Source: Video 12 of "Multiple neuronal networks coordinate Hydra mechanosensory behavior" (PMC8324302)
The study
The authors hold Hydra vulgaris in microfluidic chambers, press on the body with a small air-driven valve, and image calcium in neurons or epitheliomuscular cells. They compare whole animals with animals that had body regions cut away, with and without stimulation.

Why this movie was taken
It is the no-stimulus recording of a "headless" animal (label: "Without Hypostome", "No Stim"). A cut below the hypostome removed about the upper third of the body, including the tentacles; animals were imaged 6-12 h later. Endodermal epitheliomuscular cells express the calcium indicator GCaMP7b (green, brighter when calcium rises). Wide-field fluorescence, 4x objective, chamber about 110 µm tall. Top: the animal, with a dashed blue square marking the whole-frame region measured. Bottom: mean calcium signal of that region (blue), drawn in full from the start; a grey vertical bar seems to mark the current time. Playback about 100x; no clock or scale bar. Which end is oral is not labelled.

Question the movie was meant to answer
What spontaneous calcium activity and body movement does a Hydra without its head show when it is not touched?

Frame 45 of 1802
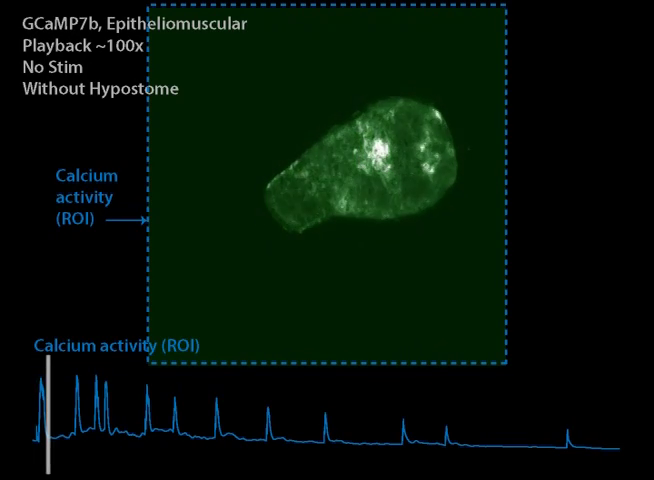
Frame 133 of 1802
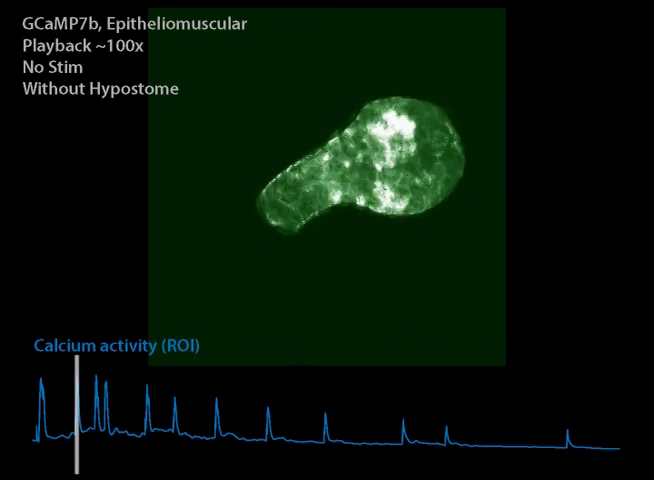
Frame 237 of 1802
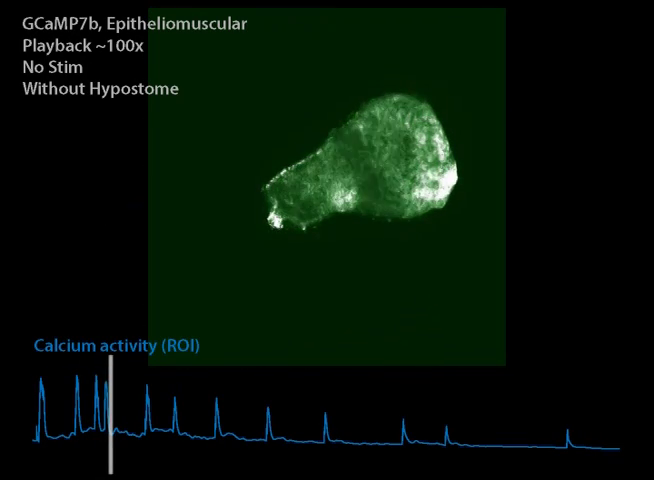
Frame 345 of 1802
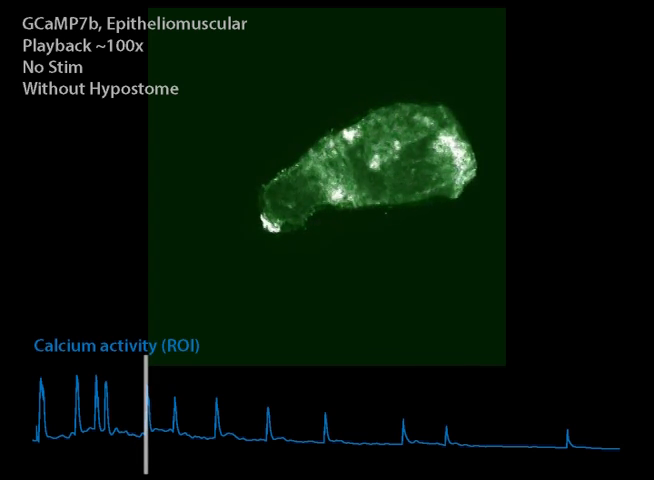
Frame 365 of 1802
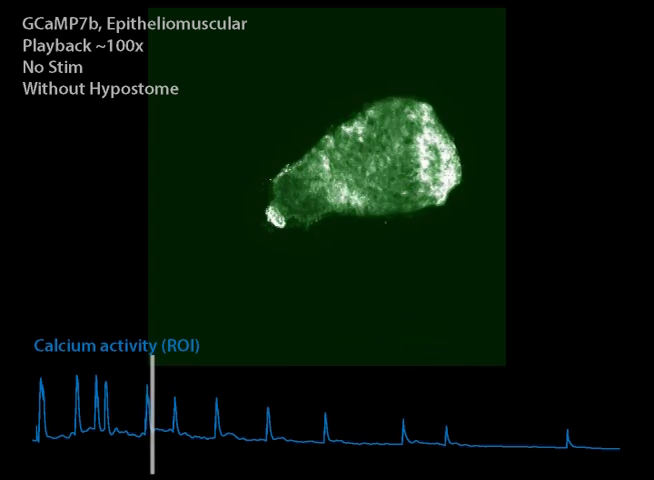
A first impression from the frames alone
Local events shrink from broad patches to single points over the recording. Early local events cover large territories (133, 155, 258, 412). They later become compact groups (926, 1183), then a small spot at 1441 and pinpoints at 1801. The notes mention sparser firing, but the loss of spatial size is a separate feature. Falling cell-to-cell coupling would explain both smaller local events and shrinking bursts, which makes it a testable single cause. Falling neural drive or bleaching below the display threshold could look the same.

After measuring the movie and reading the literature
Hydra's local calcium flashes weaken as bursts thin
In one beheaded Hydra, calcium activity between whole-body contractions becomes weaker and covers less tissue over the recording, but this mostly follows rarer contractions and dimmer flashes, and flash size is not shown to shrink as a separate effect or because cells became disconnected.

The proposed cause, falling cell-to-cell coupling, cannot be tested in this movie, and the claim that events shrink as a separate feature is only partly upheld.

Pooled over all quiet frames, the shrinkage is there. Measuring each event at half its own peak, the 90th percentile area falls from 2654 to 399 px and the spatial correlation length halves. Dimming early frames to 40% does not reproduce it. But pooling mixes phases. After 8 of 11 testable bursts, and in 0 of 4 quiet control windows, the column brightens again 32-68 frames later; these are the broad patches. Bursts become rare, so late stills fall in silences that do not exist early.

With one value per burst cycle and the phase matched, area has no trend at 35-60 frames after the burst (11 cycles, rho -0.09). It falls at 60-90 (10 cycles, rho -0.82), where amplitude falls equally and accounts for it (partial rho -0.03). At 90-125 frames (9 cycles) both fall and a partial rho of -0.47 remains. Median area has no significant trend at any lag. So weaker and rarer activity explains most of what was seen; a real late loss of size is not excluded.

The quoted endpoints are weak. The spot at 1441 is the decay of an event that began as a point at 1413 and reached 71 px at 1429. The pinpoint at 1801 is a fixed few-pixel spot present since 1785, possibly a damaged cell.

Coupling: the burst at 1645 still fills the aboral half of the column much as early bursts did. Nerves could synchronise that, so partial uncoupling remains possible. In another study heptanol, a gap-junction blocker, stopped pinch-evoked contraction.

Other movies, not matched for phase: the length scale falls clearly in 2 of 5 (bisected, body column), not clearly in the other headless animal, weakly in Video 10 (labelled as stimulated despite its caption) and hardly in the whole animal; active fraction falls in all five.

The source paper measures whole-animal averages, contraction probability, intervals and duration. It reports bleaching, dissociation after about 30 min and possible phototoxicity, which would suffice for an ordinary decline, though the cause is untested. No paper found reports the shrinkage, but one important muscle-imaging study could not be opened. Raw frames, dye transfer and a varied light dose would decide.

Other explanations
1. Falling cell-to-cell coupling (0.1). For: pooled length scale halves. Against: no area trend at lag 35-60 in 11 cycles; the 1645 burst still fills the two aboral quarters (saturated fraction 0.77, 0.86; 0.84, 0.90 at 137). Nerve-synchronised bursts could hide partial uncoupling.
2. Falling neural drive or pacemaker rate (0.35; may be the cause behind the best account). For: bursts thin and broad events follow bursts. Against: nothing measured; neurons not imaged.
3. Bleaching as sole cause (0.15). For: amplitude and area fall together, and the paper attributes falling amplitude in a related experiment to bleaching. Against: half-max area survives dimming to 0.4; bleaching does not make bursts rarer.
4. Phase selection as sole cause (0.15). For: a check at lag 35-60; frame 1441 is a decay phase. Against: area and amplitude fall at lag 60-125.
5. Late pinpoints are shed or dying cells (0.5, for the 1801 spot only, n=1). For: few pixels, sudden, fixed, dissociating tissue. Against: the 1413 point grew into a patch of 71 px. Not resolvable at 4x.

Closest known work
Nearest, opened: PMC8324302, the source paper. Same preparation; reports long intervals in headless animals, dissociation, possible phototoxicity and bleaching. Not measured there: spatial extent of activity between bursts, and its dependence on time since a burst.
PMC7452734 (opened in passages): whole-body ectodermal and endodermal muscle calcium; says epithelial action potentials likely spread through gap junctions. Different: varies osmolarity, food, temperature; no local event size over time in what was read.
PMC3882753 (opened in passages): epithelial gap junctions carry dye and electrical coupling; heptanol stops pinch-evoked contraction with or without nerves. Different: no spontaneous endodermal events over time.
PMC11452936: title and opening only.
Szymanski and Yuste 2019, the main endodermal muscle imaging study cited by PMC7452734, was searched for and not found, so the post-burst rise may already be described there. Searches 24-26, 31-33, 37, 38 found no report of shrinking local events. Left as new: a measurement, in one animal, of a mostly ordinary decline.

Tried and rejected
Fixed dF/F and 6-MAD thresholds gave inconsistent late trends, and the first burst mask removed local events at 257, 413, 605 and 1181; replaced in a check. The first rebound finder missed rises by placing the trough late; redone with a control in a check. My earlier reading that a twofold size decline survives matching for lag came from pooled frames; per-cycle tests support it only in part. The first cross-movie run gave no output; repeated at half resolution. Burst amplitude could not be compared because bursts saturate.

